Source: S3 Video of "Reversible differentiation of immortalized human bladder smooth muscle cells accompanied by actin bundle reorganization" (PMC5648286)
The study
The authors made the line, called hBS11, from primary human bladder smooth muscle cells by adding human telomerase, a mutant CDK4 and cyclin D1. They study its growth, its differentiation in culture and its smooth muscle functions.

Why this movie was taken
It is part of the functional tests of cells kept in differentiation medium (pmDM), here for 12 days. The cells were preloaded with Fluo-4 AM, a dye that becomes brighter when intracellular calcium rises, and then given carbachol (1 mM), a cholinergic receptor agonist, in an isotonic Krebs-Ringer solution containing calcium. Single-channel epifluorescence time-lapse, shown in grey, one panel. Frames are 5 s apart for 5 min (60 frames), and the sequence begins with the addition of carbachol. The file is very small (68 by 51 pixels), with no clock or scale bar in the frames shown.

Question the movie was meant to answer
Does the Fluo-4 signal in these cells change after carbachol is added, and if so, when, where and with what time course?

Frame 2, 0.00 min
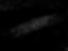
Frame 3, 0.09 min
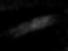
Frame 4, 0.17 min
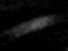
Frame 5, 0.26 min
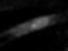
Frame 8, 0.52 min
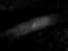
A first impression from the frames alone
Calcium rises repeat with lengthening gaps under one carbachol addition. Fluo-4 in this cell rises and falls three times and begins a fourth rise, with onsets near 0, 57, 160 and about 285 s and a roughly 65 s quiet period before the last. The background describes only agonist addition and does not predict repeated slow events. In other smooth muscle, cycles of IP3-driven release and SERCA refilling produce agonist-evoked oscillations. I infer that slower refilling, falling IP3 or receptor desensitization stretches the gap. Interval lengthening is clearer from onset to onset than from crest to crest (75-80 s, then 85-95 s). One cell with no pre-drug record cannot exclude spontaneous activity.

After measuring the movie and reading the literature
Repeated calcium rises after one carbachol dose
After one addition of carbachol, one human bladder muscle cell brightened and dimmed three times and began a fourth rise, with each wait longer than the last; the paper already reports the repeated rises, and only one or two of six comparable cells in its companion movie lengthen at every step.

What cannot be tested comes first. No movie here has a pre-drug period or vehicle control, and no blocker was applied during the repeated phase, so cause and mechanism are untested. The one test of generality that could be run, the timing in the companion movie, did not support lengthening as a rule.

The rises themselves are real. In the single S3 cell the Fluo-4 signal crests at 25, 95 and about 185 s, is flat from about 210 to 280 s, and is rising when the movie ends. The range is about 46 times the noise. The change belongs to the cell: it falls off with distance, cell-free areas stay near zero and other bright patches do not follow. Over 48 ways of measuring, onset intervals are 90-98 s then 115-135 s and crest intervals 70-75 s then 80-95 s. Rise height drops from 60 to 49 to 29. Frame 1 is black and frame 2 already bright, so the first onset was not recorded, and the second is nearer 70 s than 57 s.

In S4, the other carbachol movie, 11 of 19 regions rise more than once, 9 of 19 without edge crests. Of six cells with three or more crests, two lengthen at every step, and only one falls in height at every step. One large cell keeps almost the S3 schedule, but its left part alone gives 95, 65 and 100 s. In S5, with high potassium and no carbachol, 7 of 24 selected spots repeat, so repetition does not by itself mark a carbachol effect. Three unequal random gaps fall in rising order one time in six.

The source paper already says that the first transient is followed by a 'repeated increase', titles the movie accordingly and shows three rises in Fig 4A. Fig 4C and S3 Fig plot only one response over 100 s. Atropine blocks that response at 50 uM, which supports a muscarinic first rise but says nothing about the later ones.

Intervals that grow while amplitude falls after stimulus onset are described for many cell types, with a store-depletion model (PMC10754692). Mouse detrusor cells oscillate both with carbachol and spontaneously (PMC7021722).

I conclude that the observation is correct for this cell, the repetition is in the paper, and the lengthening is at most a small new case of a known behaviour, more likely irregular timing than a rule. Refilling, falling IP3 and desensitization remain guesses.

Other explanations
1. Irregular, stochastic spiking that lengthened by chance over three gaps: about 50%. For: mixed S4 trends; three unequal random gaps are in rising order 1 time in 6; stochastic intervals in airway muscle. Against: amplitude run-down in S3.
2. Spontaneous or non-carbachol activity: about 20-25%. For: no baseline; 38.2% of mouse detrusor cells oscillated spontaneously and were unaffected by carbachol; repeats in S5, though high potassium is itself a stimulus. Against: rise in progress as drug is added in S3; atropine block in Fig 4C (different dose and protocol).
3. Waves from neighbouring cells: about 10-15%. For: S4 shows spread along and between cells. Against: S3 ends rise within 1.5 s and nearby patches do not match.
4. Focus, shape or lamp change: below 3%; neighbours and background do not follow, centre is steady.
5. Bleaching: can lower crests, cannot set intervals; troughs do not fall (17.7, 22.8, about 21).
Rivals 1-3 overlap and need not sum to one.

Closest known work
Nearest for the lengthening: PMC10754692 (opened): many cell types show, at stimulus onset, gradually increasing intervals and decreasing spike amplitude ('cumulative refractoriness'); HEK data, store-depletion model. Left as new: only that one human bladder muscle line cell looks like this, untested as a rule.
PMC5648286 (opened): same cell; reports the repeats, not their timing.
PMC7021722 (opened): mouse detrusor tissue, Fluo-4; carbachol gives a transient with superimposed oscillations; spontaneous cells also exist. Interval drift not seen in passages read.
PMC13506759 (opened): mouse detrusor slices, oscillation frequency across carbachol steps; no within-step slowing in passages read.
PMC4133161 (opened): airway muscle, methacholine, stochastic intervals. PMC2917103 (opened): random intervals from channel noise.
PMC3842897 (opened): cultured pig detrusor cells, no shape response to carbachol.

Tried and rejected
Lengthening as a general property: 2 of 6 S4 cells at every step; one cell (B2) changes from 50/115/90 to 115/90 with threshold, and the large cell's sub-regions disagree (75/75/115, 70/95/100, 95/65/100). Falling crest height as general: 1 of 6. Carbachol-specific repetition: S5 has repeats in 7 of 24 spots. Frame 1 black as baseline subtraction: undecided; S4 also starts black, S5 starts dim and structureless. S3 as a flipped crop of S4: shape match 0.93 with the upper-left S4 cell but trace correlation 0.10, rejected. Travelling wave in S3: not resolvable at 5 s. Literature: 9 open-access searches only; older bladder papers may be missed.

